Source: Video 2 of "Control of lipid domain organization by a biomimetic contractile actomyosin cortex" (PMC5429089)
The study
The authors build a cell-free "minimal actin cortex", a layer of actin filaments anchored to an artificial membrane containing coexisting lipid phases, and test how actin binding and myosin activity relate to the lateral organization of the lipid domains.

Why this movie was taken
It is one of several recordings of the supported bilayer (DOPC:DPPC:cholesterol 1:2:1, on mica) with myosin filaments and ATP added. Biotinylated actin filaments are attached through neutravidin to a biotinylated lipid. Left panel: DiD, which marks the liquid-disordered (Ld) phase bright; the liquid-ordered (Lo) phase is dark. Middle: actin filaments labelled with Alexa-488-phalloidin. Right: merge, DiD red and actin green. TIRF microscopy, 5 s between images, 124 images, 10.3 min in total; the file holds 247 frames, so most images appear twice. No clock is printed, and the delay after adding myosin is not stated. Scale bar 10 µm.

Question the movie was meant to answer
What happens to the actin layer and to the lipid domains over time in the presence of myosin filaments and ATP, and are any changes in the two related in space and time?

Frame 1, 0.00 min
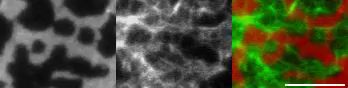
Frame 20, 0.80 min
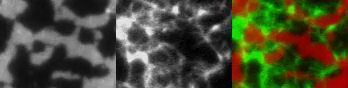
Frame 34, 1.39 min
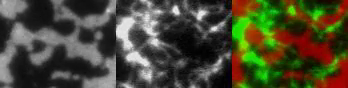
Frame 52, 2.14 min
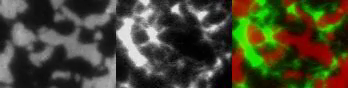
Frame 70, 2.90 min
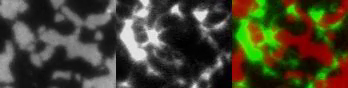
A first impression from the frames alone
Phase connectivity inverts: Lo becomes almost one connected region while Ld breaks into separate pieces. At the start, several round or lobed Lo domains sit in a mostly continuous Ld phase. By about 5 min Lo is nearly continuous and Ld lies in isolated lobes, spots and strips, with no obvious large change in Ld area. Ordinary coarsening reduces boundary and rounds domains. Here the boundary is longer (about 10% in my earlier notes) and stays so. I infer that actomyosin could act as a percolation switch, deciding which phase allows long-range diffusion without changing the lipid composition. The cause is not proven, and the small field cuts many domains at its edges.

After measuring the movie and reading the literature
Contracting actin cuts one membrane phase, joins other
In two recorded fields of an artificial membrane, as the attached actin-myosin layer contracts, thin bridges of the fluid phase are lost where actin is dense, so the fluid phase breaks up and the ordered phase joins into nearly one piece, with little change in the area of either.

Two limits come first. There is no movie without myosin or ATP, and no diffusion was measured. Myosin as the cause is therefore inferred, and the proposed switch for long-range diffusion is untested.

What is seen is an exchange of connectivity. Ld first surrounds several Lo patches. As actin contracts, thin Ld bridges are lost, Ld becomes islands, and Lo patches join. The largest Ld piece falls from 97% of all Ld to 53-64%; the largest Lo piece rises from 46% to 75-100%; Ld area falls only from 41.2% to 39.3%. At 40% fixed area the result is the same. At 48% Ld still spans top to bottom, although it fragments. The outcome rests on a few narrow necks, and it is a net one: 22 splits against 15 joins. Drift and bleaching are too small to explain it.

It occurs in 2 of 2 measured fields of this mixture. In Video 1 the largest pieces stay near 0.31 (Ld) and 0.65 (Lo) for 250 s, then move to 0.13 and 0.95 by 325 s. Only the left half flips; the right half was already Lo-connected. Video 5, of other lipids with Ld at 65%, does not flip. Videos 3 and 4 are crops of Video 1. The longer boundary (+7 to +10%) is not general: Video 1 is -2%.

Actin measured before the change is higher at sites about to be lost than at equally deep sites that remain, in 5 of 5 intervals here and 7 of 7 in Video 1. The intervals overlap. This fits pulling by the contracting layer but also wetting by Lo-binding actin. Indeed Fig. 2C shows actin alone breaking Ld loops over 32 min. The 45 min incubation and the flat 250 s favour contraction as the trigger, at about 75%.

The paper holds much of this. Fig. 3B plots constant Lo area and rising Ld number, attributed to splitting. Fig. 3A, enlarged, shows the change by eye and probably contains this movie's field; that corrects my first reading of it. The text does not say that Lo joins in this mixture or that the spanning phase changes. In a plane, both follow largely from cutting bridges near equal areas, and a simulated contractile emulsion gives a related outcome. This is a modest extension of a reported effect. A no-ATP movie and FRAP across a cut bridge would decide.

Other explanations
1. Passive actin adhesion or crowding still under way. For: Fig. 2C shows Ld break-up with actin and no myosin over 32 min at 24 C; actin marks the sites beforehand, as wetting would too. Against: Methods give about 45 min of actin incubation and then a wash, and Video 1 connectivity is flat for 250 s. About 18% as main cause; a contribution is likely.
2. Ordinary coarsening. For: boundary length falls 2% in Video 1; Ld joins occur. Against: boundary rises 7-10% here, pieces increase, and losses sit at actin-rich sites. About 3%.
3. Threshold, focus, drift or bleaching artefact. For: necks are near the resolution limit, and at 48% area the spanning flip is absent. Against: fragmentation is seen at every threshold tested; drift at most 0.4 px; DiD stable; repeated in Video 1. About 4%.
4. Small-field edge effect. Piece counts in the main movie depend on the crop. Video 1 is larger and repeats the exchange, but it remains field-dependent.

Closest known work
Nearest: PMC5429089 (source; opened). Same: Ld splitting at constant Lo area during contraction, with the mechanism of anchored actin pulling on phase boundaries. Left as new: the accompanying joining of Lo, the change in which phase spans, its timing, and actin enrichment before loss.
PMC3957580 (Honigmann 2014; opened, selected passages): membrane-bound actin organises Lo/Ld and prevents macroscopic domains; no contraction experiment in the passages seen.
PMC6391428 (Bonelli 2019; opened, selected passages): simulated strong contractile activity gives passive droplets in an active matrix from a 50:50 lamellar mixture; phase inversion after activity changes in extensile mixtures. Related outcome; a bulk fluid model, not anchored actin on lipid.
PMC7175421, PMC12499385: openings of abstracts only.
Köster 2016 (cited by the source): not found in a check, not read.

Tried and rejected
Rejected as full explanations: drift, bleaching, pure threshold effect. 'Longer boundary' is not general: Video 1 -2%. 'One-way cutting' was rejected: 22 splits, 15 joins. Videos 3 and 4 are crops of Video 1. Video 2 does not match Video 1 (best 0.52). Overlapping Video 1 sub-windows are not independent: at scale 0.96, 0 of 24 moved toward Ld; at scale 0.7, 2 of 45 did. Fig. 3A could be judged by eye only.

